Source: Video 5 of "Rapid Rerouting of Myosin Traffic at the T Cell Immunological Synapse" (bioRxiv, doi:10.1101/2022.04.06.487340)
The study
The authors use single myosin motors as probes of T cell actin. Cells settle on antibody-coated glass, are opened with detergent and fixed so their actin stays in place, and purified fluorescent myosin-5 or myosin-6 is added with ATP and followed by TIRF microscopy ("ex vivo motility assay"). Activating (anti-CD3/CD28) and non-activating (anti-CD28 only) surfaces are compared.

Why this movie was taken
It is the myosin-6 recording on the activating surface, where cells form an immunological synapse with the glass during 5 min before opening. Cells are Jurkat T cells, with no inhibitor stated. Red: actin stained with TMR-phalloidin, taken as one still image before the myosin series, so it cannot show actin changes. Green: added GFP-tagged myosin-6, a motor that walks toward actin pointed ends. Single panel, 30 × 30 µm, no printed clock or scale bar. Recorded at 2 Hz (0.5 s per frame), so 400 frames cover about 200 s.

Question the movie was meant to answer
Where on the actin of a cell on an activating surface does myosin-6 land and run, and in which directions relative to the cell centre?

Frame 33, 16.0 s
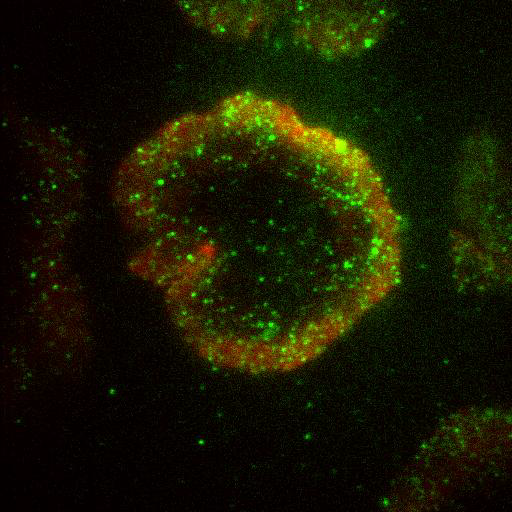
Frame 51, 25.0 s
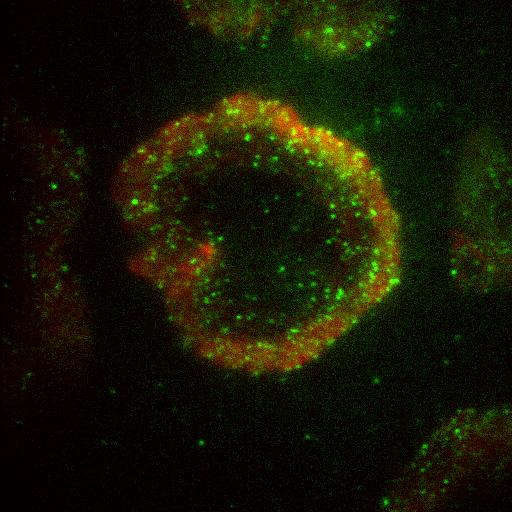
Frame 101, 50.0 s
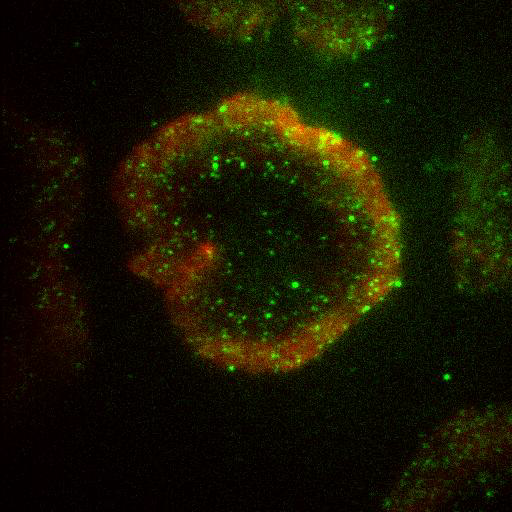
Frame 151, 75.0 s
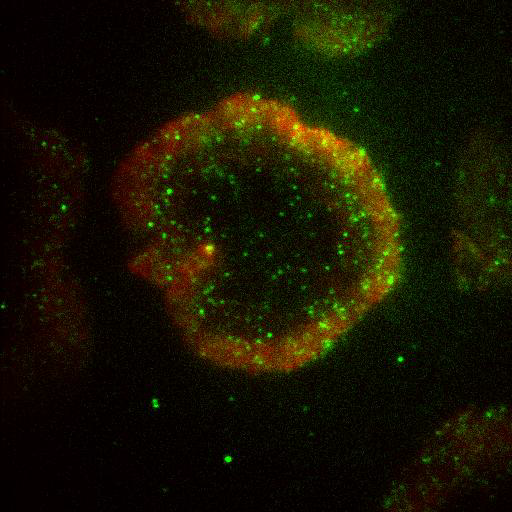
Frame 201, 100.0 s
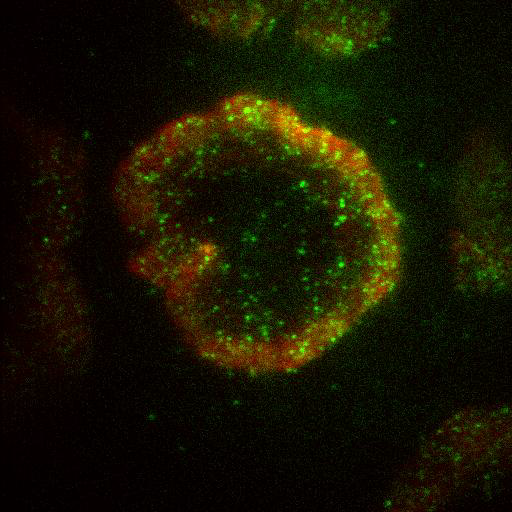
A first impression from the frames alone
Myosin-6 runs both ways around the synapse ring, with no common inward heading. Frames: the notes count 97 isolated runs, of which 56 go mainly along the ring (29 one way, 27 the other), 27 go inward and 14 outward. Examples are a run along the ring at 42.5-46.5 s, an along-ring and somewhat outward run at 113.0-116.0 s, and an inward run on the notch-side patch at 126.0-129.5 s. Known: myosin-6 walks to pointed ends, so a branched network with barbed ends at the membrane should give mostly inward runs. The notes' comparison with the non-activating cell (40 inward, 5 outward of 53) shows that the same measure can detect a bias. Inference: the tracks on the activated synapse are mixed in polarity, either as antiparallel arcs or as a disordered mesh. The spread is not clearly different from no preference, so arcs are favoured by context and not proven by the angles.

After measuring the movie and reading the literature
Myosin-6 loses its inward heading at the synapse
On the actin of one activated T cell the motor myosin-6 shows little shared heading, whereas on one resting cell it runs mostly inward; the paper already reports and plots this for many cells, apparently with this same cell as an example.

First, what is open. The claim that runs favour the ring direction depends on how runs are chosen, only one myosin-6 activating movie exists, and the mechanism cannot be tested in it.

Myosin-6 walks toward pointed ends, so actin with barbed ends at the cell edge should send it inward. In this activated cell it has no strong common heading. Of 107 strict runs, 22 went inward, 15 outward, 41 one way along the ring and 29 the other. Of 232 looser runs, 62 went inward and 42 outward, a mean inward component of 0.076±0.046, or 0.114±0.072 once false links are removed. A weak inward bias is therefore still possible. The same code finds a heading in 3 of 3 control movies: 103 of 195 inward for myosin-6 on a resting cell, 317 of 653 inward for myosin-5 on an activated cell, 107 of 177 outward for myosin-5 on a resting cell.

The along-ring preference is mixed evidence. It is present in strict runs (70 of 107, p=0.0018) and survives removal of false links (-0.233±0.085), but looser runs lack it (128 of 232, p=0.13). Shuffled frames lean the same way by geometry alone, 237 of 419. A correlation without tracks shows it at the rim, but already at 1 s and also in the myosin-5 cell, so shape may contribute. Neighbouring runs share no detectable axis, with too few close pairs to be decisive. Antiparallel arcs, known in the pSMAC (PMC5560663), stay possible and unproven.

A zone pattern may lie under the flat mean. Outer runs lean inward (0.285±0.105) and inner ones do not (-0.083±0.097), about 2.5 SE apart. The correlation supports this only in one band, 61±27, and not at the rim, 34±40.

The paper reports all the main points. It cites this video for nearly isotropic travel with a preference for circulation, appears to show this cell in Fig. 3A with the pooled plot in Fig. 3C, and plots the zones in Fig. 4B. Table S1 lists 87 cells and 71,844 runs. It also did the Arp2/3 inhibition and the myosin-5 comparison that the first reader proposed.

The finding is sound in its central point, uncertain on arcs, and not new. All that is added is a false-link check in one cell, with my linker rather than the paper's tracks.

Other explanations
Likelihoods overlap because rivals can act together.
1. Antiparallel concentric arcs as the main cause here, 25%. For: 70 of 107 strict runs along the ring, still -0.233±0.085 after false-link removal; rim correlation; arcs are known in the pSMAC (PMC5560663). Against: no excess in the looser sets; rim anisotropy already present at 1 s and in V2; no local alignment (underpowered); arcs not resolved in the actin image.
2. Tracking error hides an inward majority, 10%. For: crowding; in-cell spots spread less in 6 s than in V4 (21,604 vs 38,980 nm2); my linker needs ≥4 s runs and caps steps at about 290 nm/s, and the paper's mean speeds are near 200 nm/s and above, so fast runs may be lost. Against: false-link removal lifts cos only to 0.114±0.072, vs 0.39 in V4 uncorrected; no strong inward correlation except a weak one at 0.8-1.0.
3. Disordered mesh with no zones, 20%. For: no local order; zones only 2.5 SE. Against: the paper's pooled zones.
4. Stage drift: excluded, about 0.02 px/s.

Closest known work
Nearest: source preprint 10.1101/2022.04.06.487340 (opened), same movie and conclusion in 87 cells, with zone split and Arp2/3 inhibition. Left over: only a per-cell false-link check. PMC5560663 (opened at passages): cites Murugesan 2016 for formin-made concentric antiparallel arcs in the pSMAC; structure, not motor headings. PMC4377546 (opened at passages): myosin V/VI scaffolds on detergent-extracted keratocyte actin, heading measured against a polarity field; similar assay, other cell, multi-motor scaffolds. PMC5100289 (Murugesan arcs): tried, not available. PMC9142150 (B-cell arcs): abstract only.

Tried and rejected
My first draft said the along-ring excess equals the shuffled-frame null. That rested on two shuffles and ignored that false links are only about 20% of strict runs; 20 shuffles with subtraction overturn it for strict runs and leave it for loose runs. Six shuffles in a check gave 68 of 122 along-ring. Sign-flip null: rejected, it breaks the negative correlation of localisation noise. Unrestricted 3 px linking: 138 of 265 along-ring, cos2 -0.062±0.043, no excess. Boundary-normal reference instead of centroid weakens the strict tilt to -0.157±0.085. Very strict runs (≥10 frames, ≥10 px): 1 in the main movie against 20 in V4 and 91 in V2, unreadable. First correlation without baseline: -57±34, -16±28, 52±19, 52±29; the rim value fell to 34±40 with the baseline removed. Checks gave no output and were rerun.

